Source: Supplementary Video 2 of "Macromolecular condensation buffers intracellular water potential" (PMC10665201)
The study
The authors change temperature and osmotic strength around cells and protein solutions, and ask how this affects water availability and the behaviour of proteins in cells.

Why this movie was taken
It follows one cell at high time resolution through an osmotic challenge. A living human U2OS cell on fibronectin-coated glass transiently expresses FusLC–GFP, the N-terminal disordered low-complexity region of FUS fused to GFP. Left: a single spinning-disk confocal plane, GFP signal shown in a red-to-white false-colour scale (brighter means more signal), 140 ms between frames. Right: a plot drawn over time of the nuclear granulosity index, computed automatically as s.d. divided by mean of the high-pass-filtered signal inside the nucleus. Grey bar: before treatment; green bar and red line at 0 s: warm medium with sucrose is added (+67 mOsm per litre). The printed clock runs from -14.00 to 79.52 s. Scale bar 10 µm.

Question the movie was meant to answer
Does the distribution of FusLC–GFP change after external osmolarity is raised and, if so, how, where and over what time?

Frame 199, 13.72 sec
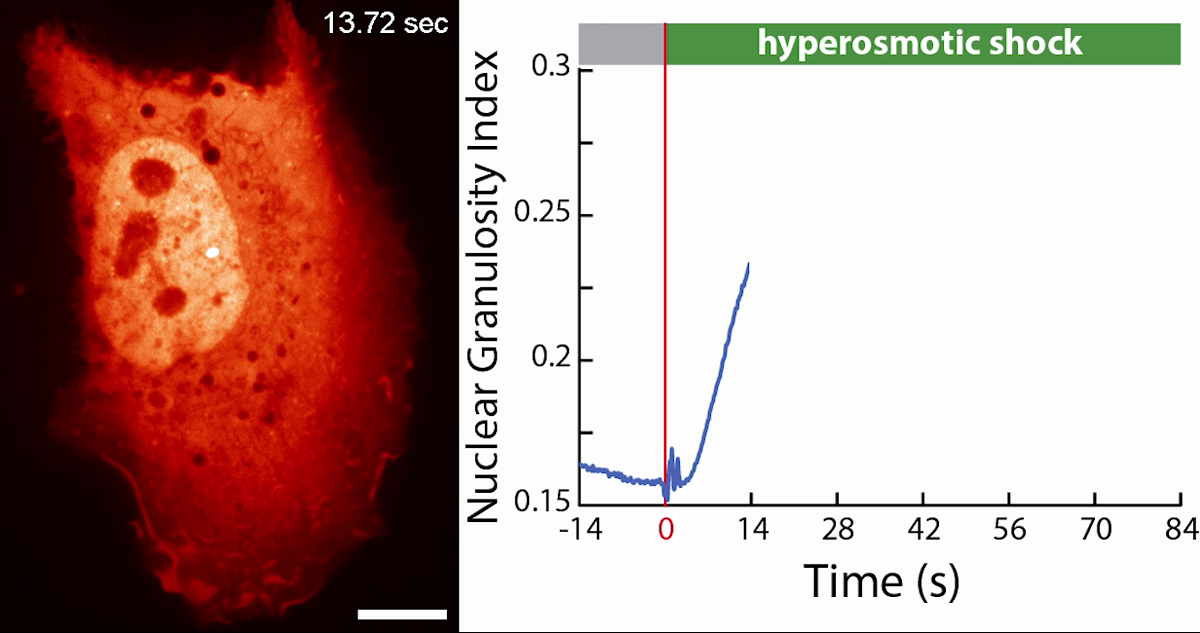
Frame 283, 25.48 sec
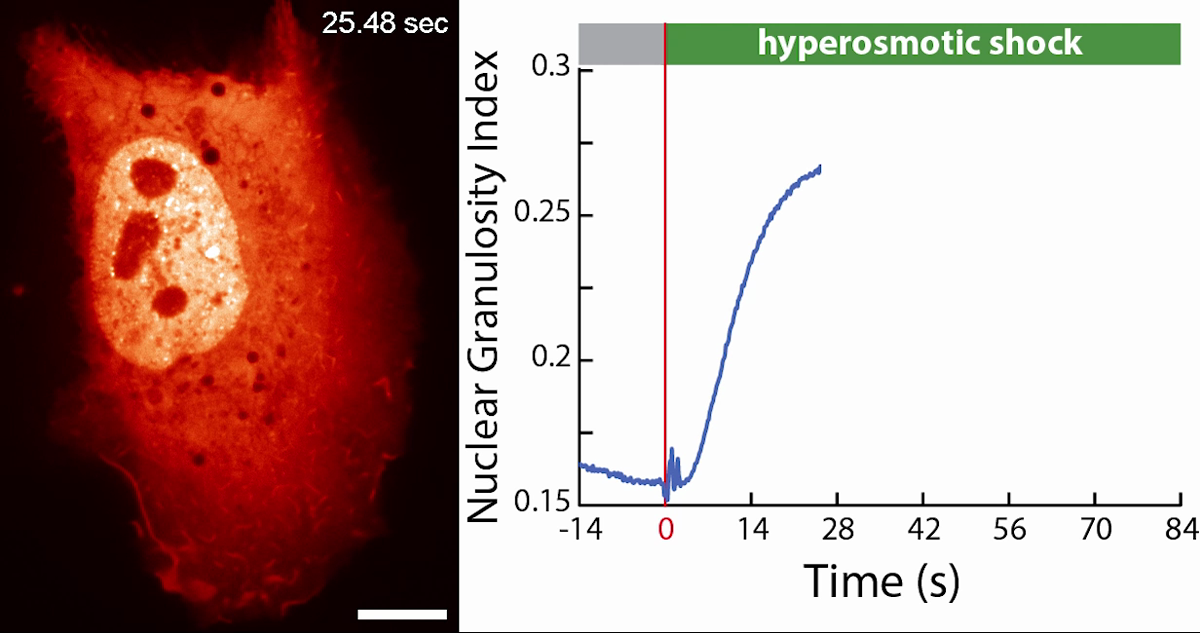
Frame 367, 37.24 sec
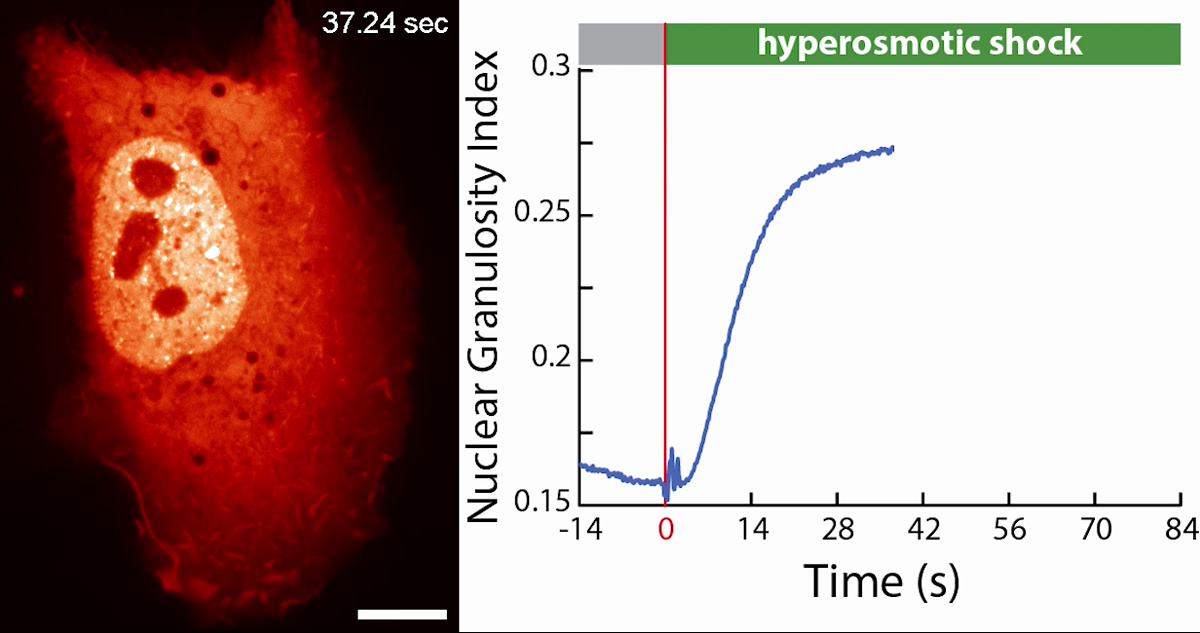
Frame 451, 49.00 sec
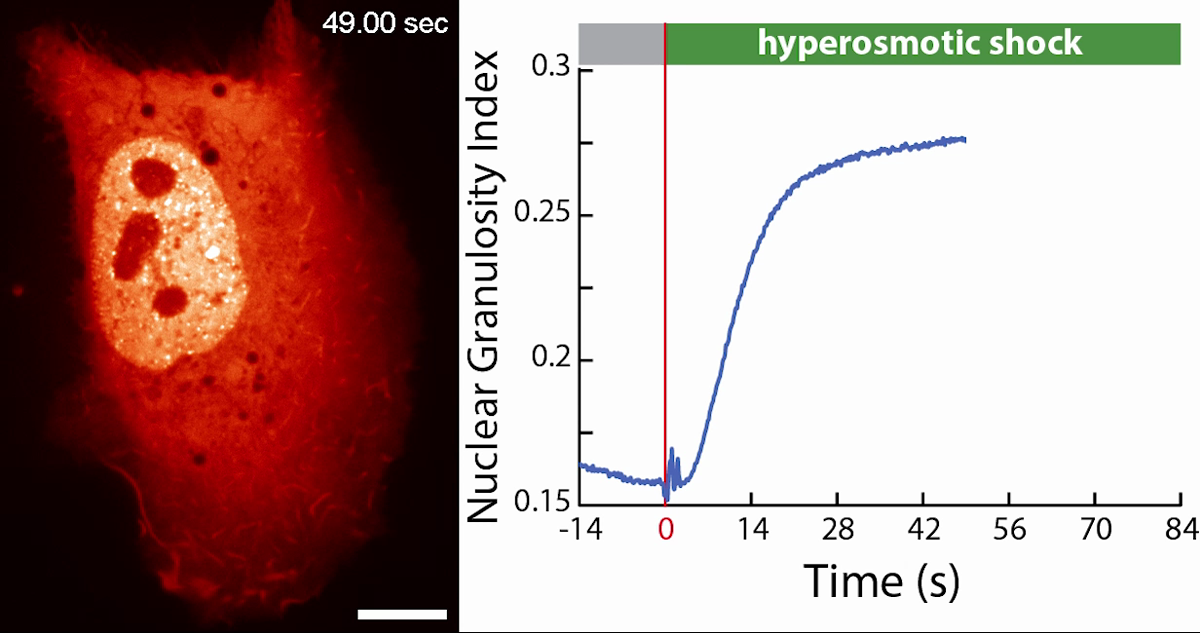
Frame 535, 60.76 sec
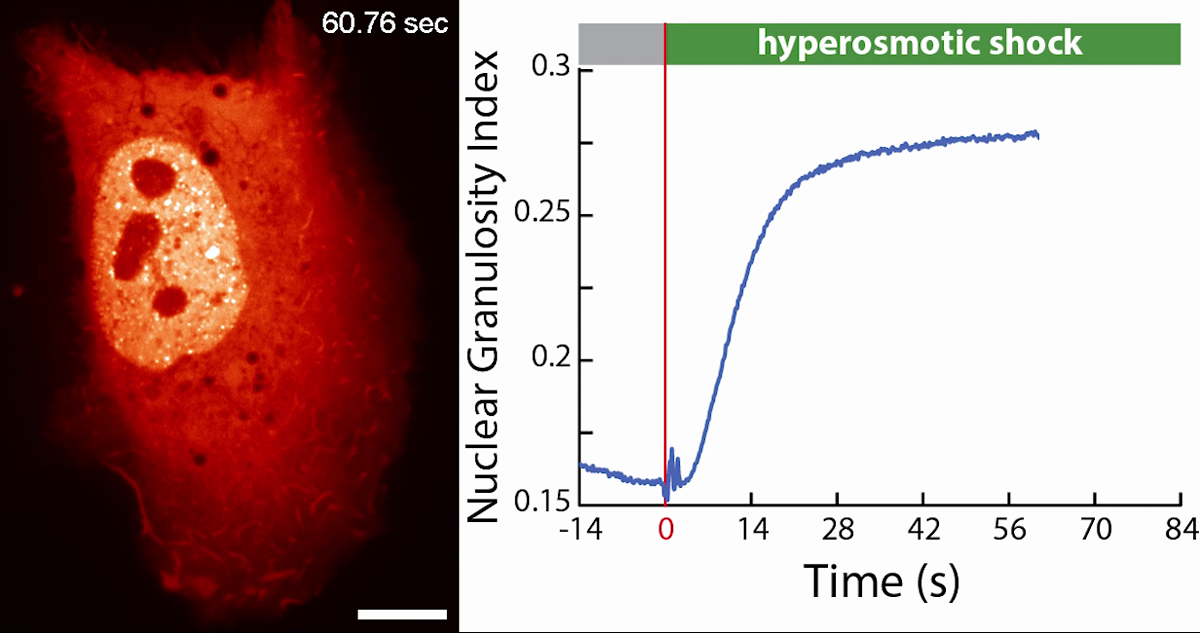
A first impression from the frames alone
FusLC specks form in the cytoplasm about as early as in the nucleus, then fade while nuclear foci keep growing. The notes place the first round cytoplasmic specks at about 5-6 s, slightly before nuclear foci can be separated (7-8 s). The brightest fade after about 20 s, while nuclear foci keep gaining contrast to the end. Both compartments should feel the same osmotic step within seconds. Cytoplasmic condensation may therefore be transient because local FusLC falls back below its threshold, or because nuclear condensates act as a competing sink. Against this, an upward shift of the section relative to the cell could simply lose the specks.

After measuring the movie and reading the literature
Fading cytoplasmic specks: probably a shifting optical slice
In one cell given extra sugar outside, faint specks strengthen in the cell body at about the same time as in the nucleus and then partly fade, but unrelated dark organelles fade by a similar amount, so a shrinking cell moving through a fixed imaging plane is the likelier, though untested, reason.

Three tests that would decide this finding are missing: a fast z-stack, a membrane dye, and GFP alone in a single plane. What follows concerns one cell in one plane.

Seen: after sucrose, compact cytoplasmic specks strengthen. The count rises from about 89-97, most of it pre-existing texture, to 157-178 at 11-31 s and falls to 111 at 77 s. The onset is shared with the nucleus: fine texture grows in both from about 4-5 s. The cytoplasm looks earlier only when each compartment is scaled to its own plateau. New round specks (34 at 14 s) end at 57% of their maximum contrast, against 94% for 119 nuclear foci. Because the tracker finds about 0.10 at random positions, it underestimates fading.

Inferred: why they fade. Dark organelles, which exclude FusLC, should not vanish because FusLC crosses a condensation threshold. Followed by the same rule they lose a similar share of contrast in all 4 selections, with every interval for the difference including zero. The in-plane edge retreats 18-30 pixels in 4 of 4 bands while the outline barely moves, and curved lines from the rim spread inward. By eye, 5 of the 14 strongest specks lie on or become such lines and a sixth is replaced by one. This suggests that the shrinking cell's folded top sinks through the plane.

Several measurements disagree. The intervals are wide, so equality is not proved. From 43 s, specks fade slightly more than dark organelles in 4 of 4 selections. Dark objects fade more far from the nucleus, as thinning predicts, but specks do not. Local pairing works at 20 and 25 s, not at 11 and 14 s. Most edge retreat ends by 28 s, it partly reverses in two bands, and part of it undoes an outward jump at addition. The line test also accepts 35 of 101 dark objects.

I therefore hold section change at about 60%, true dissolution at about 20%, and a nuclear sink at about 5%: the nucleus-to-ring ratio rises from 1.31 to 1.79, but no transport was measured.

The paper shows this cell only as a nuclear crop with a nuclear index, n = 1. Its projected movie of another cell type keeps cytoplasmic specks for minutes, under cooling. Fast condensation in both nucleus and cytosol is known (PMC7948973).

Verdict: specks, shared onset and partial fading are confirmed; cause unresolved, with an optical-section effect favoured.

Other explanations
1. Real dissolution as cytoplasmic FusLC falls below threshold, about 20%. For: slightly greater late fading than dark objects in 4 of 4 selections; perinuclear signal falls 292.6 to 220.3 between 14 and 78 s; no distance dependence. Against: the late difference is not significant, and bleaching and section change also lower the signal.
2. Individual small condensates move or ripen out of plane, about 10%. For: a few remain compact for a minute (211,269; 277,290). Against: no merging seen.
3. Nuclear condensates as competing sink, about 5%. For: nucleus/ring ratio rises 1.31 to 1.79. Against: no transport measured; section and compression change the ratio too.
4. Bleaching or display alone, about 5%. For: nucleus and cytoplasm lose about 5-7% in the 11 s before treatment. Against: nuclear foci gain contrast under the same light.

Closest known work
Nearest opened: PMC7948973 (passages): hyperosmotic condensation within seconds reorganises both nucleus and cytosol. Same: fast two-compartment onset. Left over: partial fading of cytoplasmic FusLC specks under a sustained step, whose cause is unresolved here.
PMC10665201 (source, opened in passages and figures): same cell; nucleus only.
PMC12262303 (passages opened): DCP1A condensates in cytoplasm and nucleoplasm within seconds; motion studied.
PMC6679407 (passages opened): yeast foci appear within seconds and vanish when shock is removed; here the shock is sustained.
PMC8539258 (abstract only): TLS/FUS cytoplasmic foci under hyperosmotic stress.
PMC13627572 (abstract only): SMN droplets and filamentous assemblies under crowding, so bright lines need not be folds.

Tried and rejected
Track births and deaths: dominated by existing texture and broken links. Third-moment onset: dominated by dark structures. Infinite high-pass spread: discarded, recomputed in a check. Threshold nuclear area: jumps at 36 s. 'Becomes a line' test: poorly specific. Cytoplasm-first timing: depends on scaling each compartment to its own plateau. Distance test for specks: came out against the section reading. GFP-alone movie: none.

